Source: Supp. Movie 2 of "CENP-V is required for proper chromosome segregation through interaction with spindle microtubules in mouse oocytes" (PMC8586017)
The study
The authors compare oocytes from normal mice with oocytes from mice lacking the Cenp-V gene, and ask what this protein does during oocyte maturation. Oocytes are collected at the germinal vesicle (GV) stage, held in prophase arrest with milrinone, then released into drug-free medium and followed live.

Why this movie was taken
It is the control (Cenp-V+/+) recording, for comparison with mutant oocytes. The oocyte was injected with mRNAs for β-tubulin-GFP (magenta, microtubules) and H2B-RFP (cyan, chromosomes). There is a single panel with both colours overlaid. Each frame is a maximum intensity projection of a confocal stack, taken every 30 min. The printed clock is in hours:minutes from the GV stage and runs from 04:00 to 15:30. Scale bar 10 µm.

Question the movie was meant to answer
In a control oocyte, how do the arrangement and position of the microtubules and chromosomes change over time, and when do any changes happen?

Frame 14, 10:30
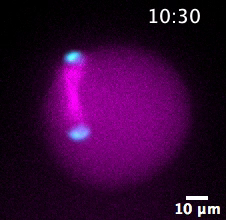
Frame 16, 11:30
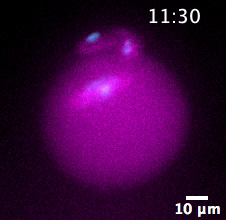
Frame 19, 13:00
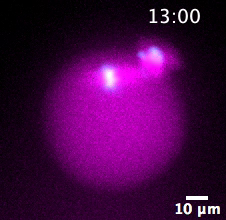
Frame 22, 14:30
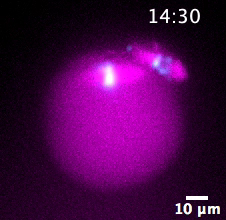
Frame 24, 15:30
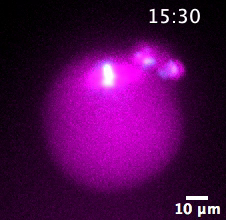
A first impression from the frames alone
Polar-body chromatin splits into two groups while the oocyte's metaphase II plate stays intact. Seen: by 14:00-14:30 most polar-body chromatin lies between two tubulin masses. By 15:00 it is in two groups about 8 µm apart, reaching about 11-12 µm at 15:30, each overlapping one tubulin mass, as the body becomes two-lobed. Over the same frames the oocyte keeps one compact plate. Known: the metaphase II oocyte is held by Emi2/CSF activity, while first polar bodies often degenerate or fragment. Inference: the polar body may lack sustained CSF activity and attempt an anaphase II-like division that the oocyte resists. Fragmentation carrying chromatin clumps apart is equally possible, since no clear central spindle links the groups. An anaphase-like event in a control polar body would mean the two sisters diverge in cell-cycle control within hours of separating.

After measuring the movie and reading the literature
Polar-body chromosomes scatter, regroup and scatter again
In one filmed normal mouse egg, the chromosomes in the small first polar body moved apart, came together and moved apart again while the egg's own chromosomes stayed in one plate; the movie does not show that the last separation was a second division, and it cannot rule one out.

Tests that cannot be run come first: nothing marks sister kinetochores, securin, the membrane or cell death, and only one control polar body was filmed with tubulin. Cause is therefore untested and no claim goes beyond this cell.

What is seen, in 1 of 1 control: polar-body chromatin is a loose group at 14:00-14:30 and two groups at 15:00 (8.7 µm) and 15:30 (11.6 µm), while the oocyte keeps one plate. The distances survive changes of threshold. The first reader's observation is right.

The reader missed that visible clumps were already 16-18 µm apart at 11:30-12:00, about 10.5 µm apart at 12:30 and together at 13:00. Going apart, together and apart again argues that wide separation here need not be an anaphase. It is not decisive: polar-body H2B at 11:30-12:00 is less than half its 13:00 value, so some chromatin was probably unseen.

Two further points favour passive movement with a changing, two-lobed cell. There are more than two clumps, and before parting the chromatin lies oblique to the line joining the tubulin masses, never across it. A fixed control polar body in Supplementary Fig. 5a is two-lobed with chromatin in only one lobe.

Several measurements go the other way. The late groups are nearly equal and move along the tubulin axis. Tubulin bridges the clumps at 12:30. The missing midzone at 15:00-15:30 (mid/ends 0.88, 0.81) is weak evidence, because in this cell's real anaphase I the same ratio falls from 1.79 to 1.06 in one frame interval. And other polar bodies do not repeat the event: two clear groups in 0 of 1 other filmed (Movie 4, rescued mutant) and 0 of 4 fixed.

The paper scores only whether a polar body is extruded; Fig. 3 shows this control only at metaphase I. Figs 1, 2, 4 and 7 and the supplement text do not discuss polar-body chromatin.

The nearest paper opened, on human first polar bodies, found 179 of 470 oocytes with fragmented ones, and cites an increase with time. Left as new is only the filmed sequence in one mouse cell. I put shape-driven scattering or early fragmentation at about 65% and a late, disorganised anaphase II at 17%. Filming every few minutes with kinetochore and membrane labels would decide.

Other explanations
The probabilities with the best reading sum to 100%.
(a) Late, disorganised anaphase II: 17%. For: tubulin masses on both sides at 14:00-14:30, near-equal groups moving along that axis, oocyte plate unchanged, regrouping at 13:00 that could be congression. Against: no perpendicular plate, no bridge at 15:00-15:30 (weak test), satellite, earlier scatter of similar near-equal shares (59:41, 56:44). Needs kinetochore counting; cannot be run.
(b) Apoptotic nuclear break-up as the main cause: 10%. For: several clumps. Against: H2B does not fall from 13:00 to 15:30 (28224-35602, no trend) and tubulin stays bright. Needs a death marker; cannot be run.
(c) Projection or rotation creates most of the apparent sequence: 5%. The late gap is deep and threshold-robust, but early distances lack part of the signal.
(d) Unstable polar-body microtubule forces moving whole chromosomes without sister separation: 3%. The 12:30 bridge fits it.
Injection or light damage could underlie any of these; an uninjected filmed control would be needed and is not supplied.

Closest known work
PMC4059947 (opened in passages), nearest: 179 of 470 human MII oocytes (38%) had a fragmented first polar body and it cites fragmentation rising with time in culture. Same: first polar body breaking into parts within hours. Differs: human, static, no chromosome or tubulin label. What is left as new is only the filmed order in one mouse cell: chromatin apart, together, apart.
PMC3849472 (opened in passages): pig first polar bodies graded intact or broken; their chromosomes can do a second division after transfer to an enucleated, activated egg. Shows competence, not spontaneous division.
PMC11989818 (abstract only): human second polar bodies move, fragment or ruffle; different polar body.
PMC3179692 (opening passage): polar bodies "designed for apoptosis".
PMC1794241 (abstract only): CSF arrest in eggs; says nothing tested here about the polar body.
Ten searches found no report of this sequence; older closed literature on mouse polar bodies was not reachable.

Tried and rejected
My earlier claim of a dense anaphase I bridge against none in the polar body compared two different measures; redone with one measure it holds for 10:30 but hardly for 11:00, so it is demoted. The claim that tubulin is lowest between groups holds at 15:00-15:30 but not at 14:00-14:30, where tubulin falls steadily from one group to the other. Angle claim: sensitive to the satellite and to low aspect ratio (1.3-2.2), kept only as not near 90°. Equal shares as proof of division: rejected, since similar shares occur early. Repeated frames: none. Saturation: affects the oocyte plate, not polar-body H2B. Movie 10: shows only the oocyte spindle in the frames viewed.

